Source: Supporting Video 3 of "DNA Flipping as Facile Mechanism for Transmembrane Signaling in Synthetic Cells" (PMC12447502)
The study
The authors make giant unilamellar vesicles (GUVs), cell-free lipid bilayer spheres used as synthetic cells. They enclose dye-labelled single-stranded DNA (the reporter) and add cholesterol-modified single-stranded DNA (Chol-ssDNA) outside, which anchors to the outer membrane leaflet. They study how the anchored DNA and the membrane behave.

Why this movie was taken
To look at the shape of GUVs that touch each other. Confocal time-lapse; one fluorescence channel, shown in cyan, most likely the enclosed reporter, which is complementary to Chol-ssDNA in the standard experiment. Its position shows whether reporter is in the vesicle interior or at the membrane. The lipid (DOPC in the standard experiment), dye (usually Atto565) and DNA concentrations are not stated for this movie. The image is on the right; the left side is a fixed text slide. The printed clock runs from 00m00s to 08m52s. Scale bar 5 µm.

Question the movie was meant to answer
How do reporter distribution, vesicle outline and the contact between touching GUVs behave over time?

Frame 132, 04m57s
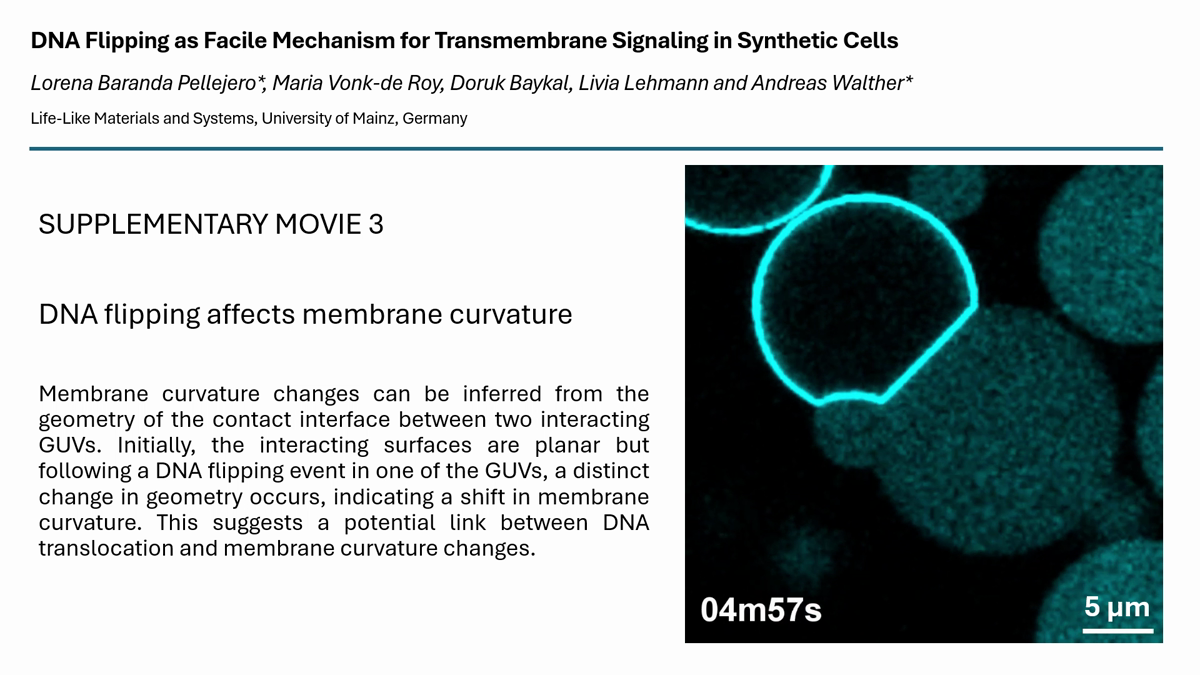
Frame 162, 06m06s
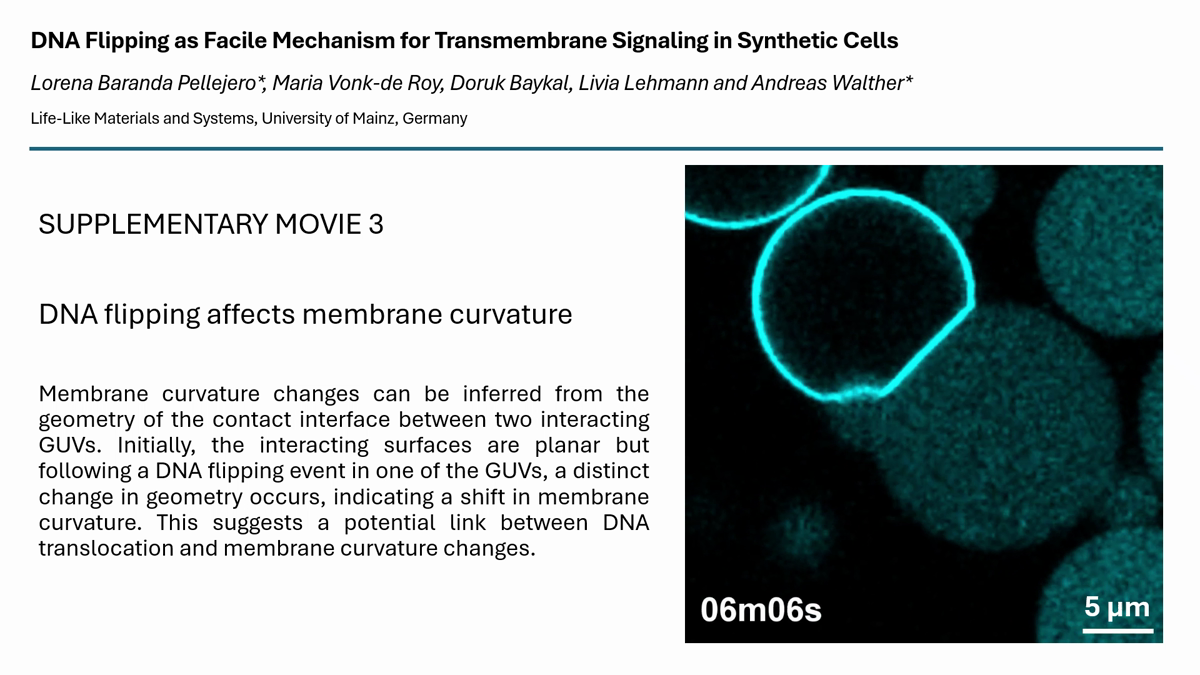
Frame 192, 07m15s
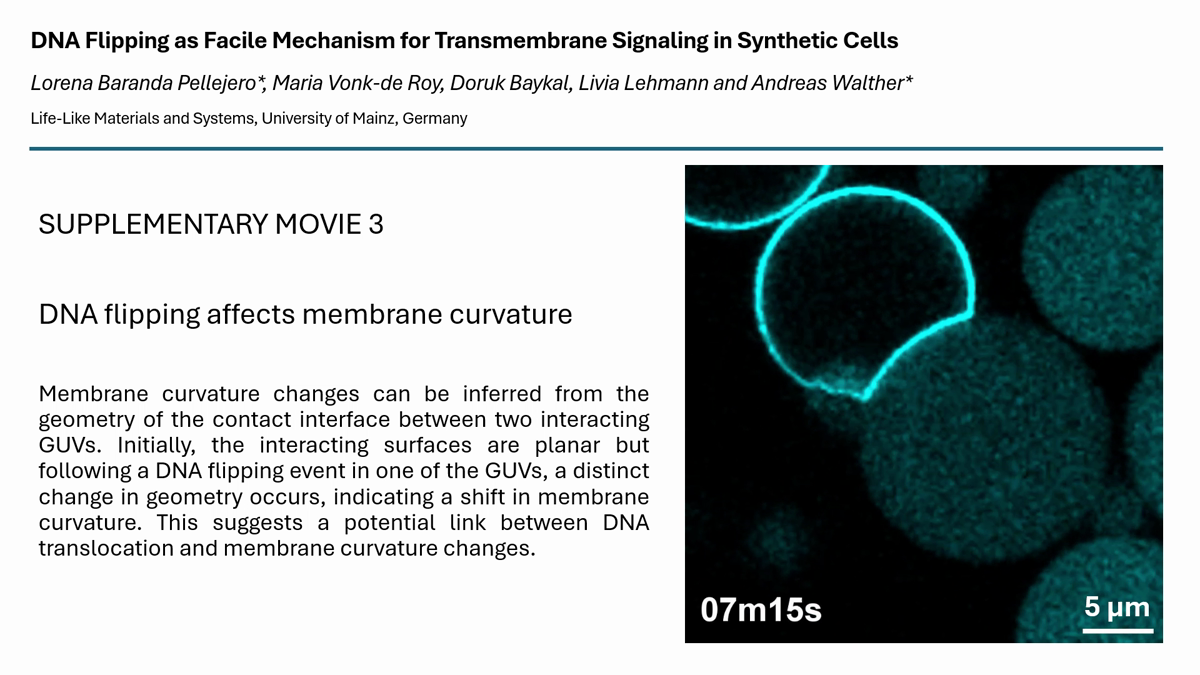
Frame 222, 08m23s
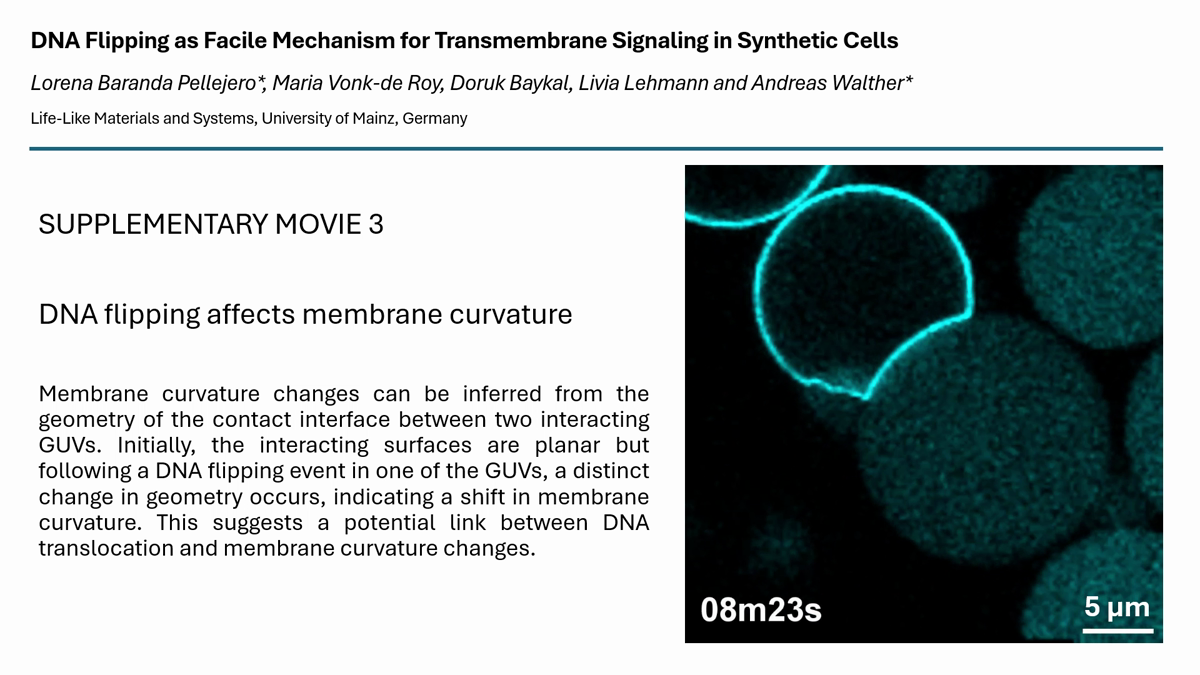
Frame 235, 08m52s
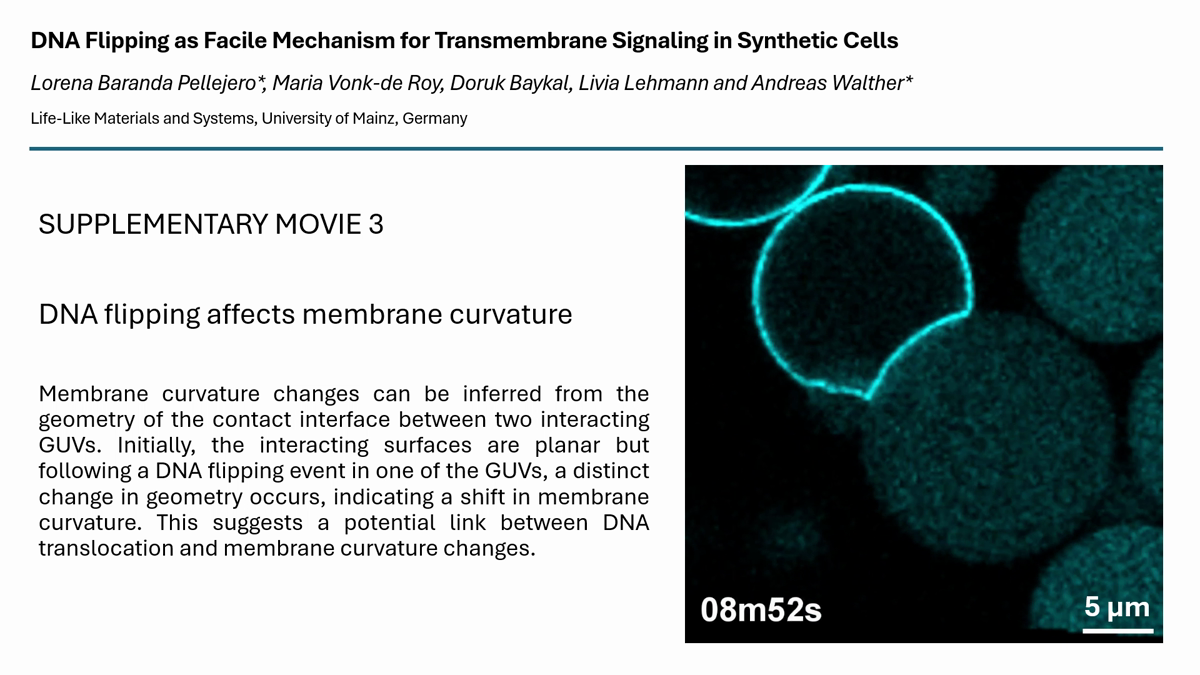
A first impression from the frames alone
The contact snaps from straight to curved minutes after reporter capture is nearly complete. Seen: the contact is straight at 06m20s and clearly curved into the switched GUV by 06m34s. The notes place the jump at 06m22s-06m25s, followed by slower deepening and a lasting arc. The rim had formed about four minutes earlier and the lumen was already nearly empty, so the bend does not track the amount of bound reporter. Known: a curved contact bows toward the lower-pressure side, and at equal tension the smaller vesicle should push into the larger one, so the direction is reversed. Inference: the system was held in a metastable state and released by a threshold event, such as a brief pore, an unpinned contact edge, slow softening, or release by the small body in the cleft. A direct, graded effect of flipped DNA on curvature does not predict this delay or jump.

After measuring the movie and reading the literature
Vesicle contact drifts, then snaps toward switched partner
In one pair of touching synthetic cells, nearly four minutes after one began capturing its DNA reporter on its membrane, the wall between them, which had been slowly reversing a slight bend, suddenly bulged into that vesicle within one frame; the cause is not established.

Limits first: this is one event in one pair (1 of 1 broad contact; 0 of 4 other movies could be scored). The deciding tests (z-stack, outside dye, tension probe, low light, unflipped pairs) cannot be run, and the one-plane volume budget speaks against the simplest model.

Two adhering vesicles share a wall whose bend reports which has the higher internal pressure. Here the smaller vesicle switches: its reporter leaves the lumen and lines the membrane, while its larger partner does not switch.

The first reader's observation holds. Between frames 169 and 170 (06m22s to 06m25s) the wall's curvature steps by 0.049 per um, about eight times the SD of other steps, from +0.009 to +0.065 on averaging, into the switched vesicle. It deepens to about 0.094 over roughly 30 s and stays. Neighbours and the free arc barely move, and no splice or duplicate lies there. The lumen had fallen below 10% by frame 115, two minutes earlier.

One correction: the wall was not simply straight. Before the flip it bowed slightly into the larger vesicle (-0.02 to -0.04; method checked on synthetic images). Afterwards it moved from -0.014 through zero near frame 140 to about +0.01, then jumped. So 'initially planar' and 'held straight' are both simplified. Part of the early change may accompany the flip, though the method changes there.

The mechanism is inference. Balancing tensions at an assumed symmetric, mobile edge, the switched vesicle's tension relative to its partner goes from about 1.1 to 0.74, to 0.34 at the step, to 0.10. Only the ratio is determined: if adhesion energy were constant, the larger vesicle's tension rose about 1.8-fold and the smaller one's fell only about 18%. The larger radius also fails to shrink as it should and later grows. The cleft membrane turned hazy before the step and changed with it, fitting slackening but also out-of-plane rearrangement.

I favour sudden relative softening of the switched vesicle. A brief pore is possible, unseen; transient pores that release tension are known. Light damage could drive the slow part. Rearrangement with the small cleft vesicle remains a serious rival.

A graded effect of captured reporter does not explain the step, but reporter capture is not DNA transfer between leaflets, so the paper's link to flipping is weakened, not refuted. In what I read (text passages, SI text, Figures 2 and 3) the paper notes the curvature change but not its delay, direction, drift or abruptness.

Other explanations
(a) OUT-OF-PLANE REARRANGEMENT OR RELEASED CONTACT EDGE (~30%): for, cleft haze steps in the same frame, the small body leaves focus during f~146-170, volume budget does not close. Against, free arc and neighbours barely move. Needs a z-stack: cannot be run.
(b) LARGER GUV BECAME TENSER (~15%; counts as part of the relative reading): for, constant-adhesion arithmetic and later rise of RL. Against, a one-frame rise without visible swelling has no obvious cause.
(c) LIGHT DAMAGE TO THE DYE-COATED MEMBRANE (~20% as driver of the slow part; compatible with a pore): for, imaging halves the neighbour's signal, 82 -> 39, and oxidised vesicles gain area, then open pores. Against, different dye, no dose control, and the drift to more negative curvature before the flip cannot come from membrane-bound dye.
(d) DIRECT GRADED EFFECT OF FLIPPED DNA (authors' reading; ~10% for the step): against, the step comes ~2 min after 90% reporter depletion. For a part of it, curvature moves from -0.040 (f48-59) to -0.014 (f76-90) about the flip, across a change of method. Reporter capture is not Chol-ssDNA transfer, which could go on unseen.
(e) WEAKER ADHESION ALONE (~5%): contact tension relative to the sum of free tensions does rise, 0.79 -> 0.85 -> 0.95, which fits some weakening; but half-width hardly changes (5.01 -> 4.92 um) and it creates no pressure difference.
(f) FUSION / HEMIFUSION OF THE PAIR (<5%): lumens stay distinct. Fusion of a tiny vesicle with the switched GUV is not excluded.
(g) DISPLAY, DRIFT OR SPLICE (<2%): checks.
Percentages overlap: (b), (c) and a pore can all sit inside the relative-tension reading.

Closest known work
Nearest opened: PMC12447502 (the source, passages): same movie, a planar-to-changed contact after a flip; lacks timing, direction, prior drift and the step. Those are what is left as new, in 1 pair.
Nearest outside it: PMC4197780 (opened, passages): GUVs under osmotic stress open ~0.3-0.5 s pores that relax pressure and tension; a mother vesicle becomes flaccid after sudden volume loss. Same: abrupt tension release. Differs: hypotonic stress, no DNA, no contact as gauge.
PMC11481189 (opened, passages): photo-oxidation adds area and fluctuations, later transient pores or collapse. Same: delayed threshold event under light. Differs: HPTS, single vesicles.
PMC10919074 (opened, passages): oil residues and charge asymmetry destabilise porated emulsion-made GUVs. Differs: electric pulses.
PMC3261509, PMC4503622 (not opened; search text only): contact angle as measure of vesicle adhesion; PEG-lipid insertion deforms GUVs.
PMC5554189 (not opened; search text only): varied contact-zone shapes between aggregated red cells.
Contact curvature following pressure difference is established knowledge. No paper in 10 searches of titles and abstracts describes a delayed contact snap after cholesterol-DNA flipping; that is limited coverage.

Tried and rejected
First large-GUV circle fit locked on neighbours; replaced by a half-level fit on free arcs. Unaveraged pre-flip curvatures in a check were too noisy; replaced by aligned averages checked on synthetic images. A check's pre-flip print is meant in the opposite sign convention and was superseded. In a check the small-GUV radius at f65-75 is biased by the change from edge to ring. Rim brightness as bound amount rejected: saturated. Drift, refocus, splice rejected. Movies 1, 2, 4, 5 searched for repeats on sampled frames: contacts too narrow, coarse or short; Movie 5 shows fusion. Within this movie the switched GUV's contact with the small cleft body bowed into it gradually from ~f96 (by eye); being a smaller body, that is the expected direction, and it was not fitted. The other switched GUV at top left was not measured. Not testable here: pores, dye entry, 3D shape, light dose, unflipped pairs.

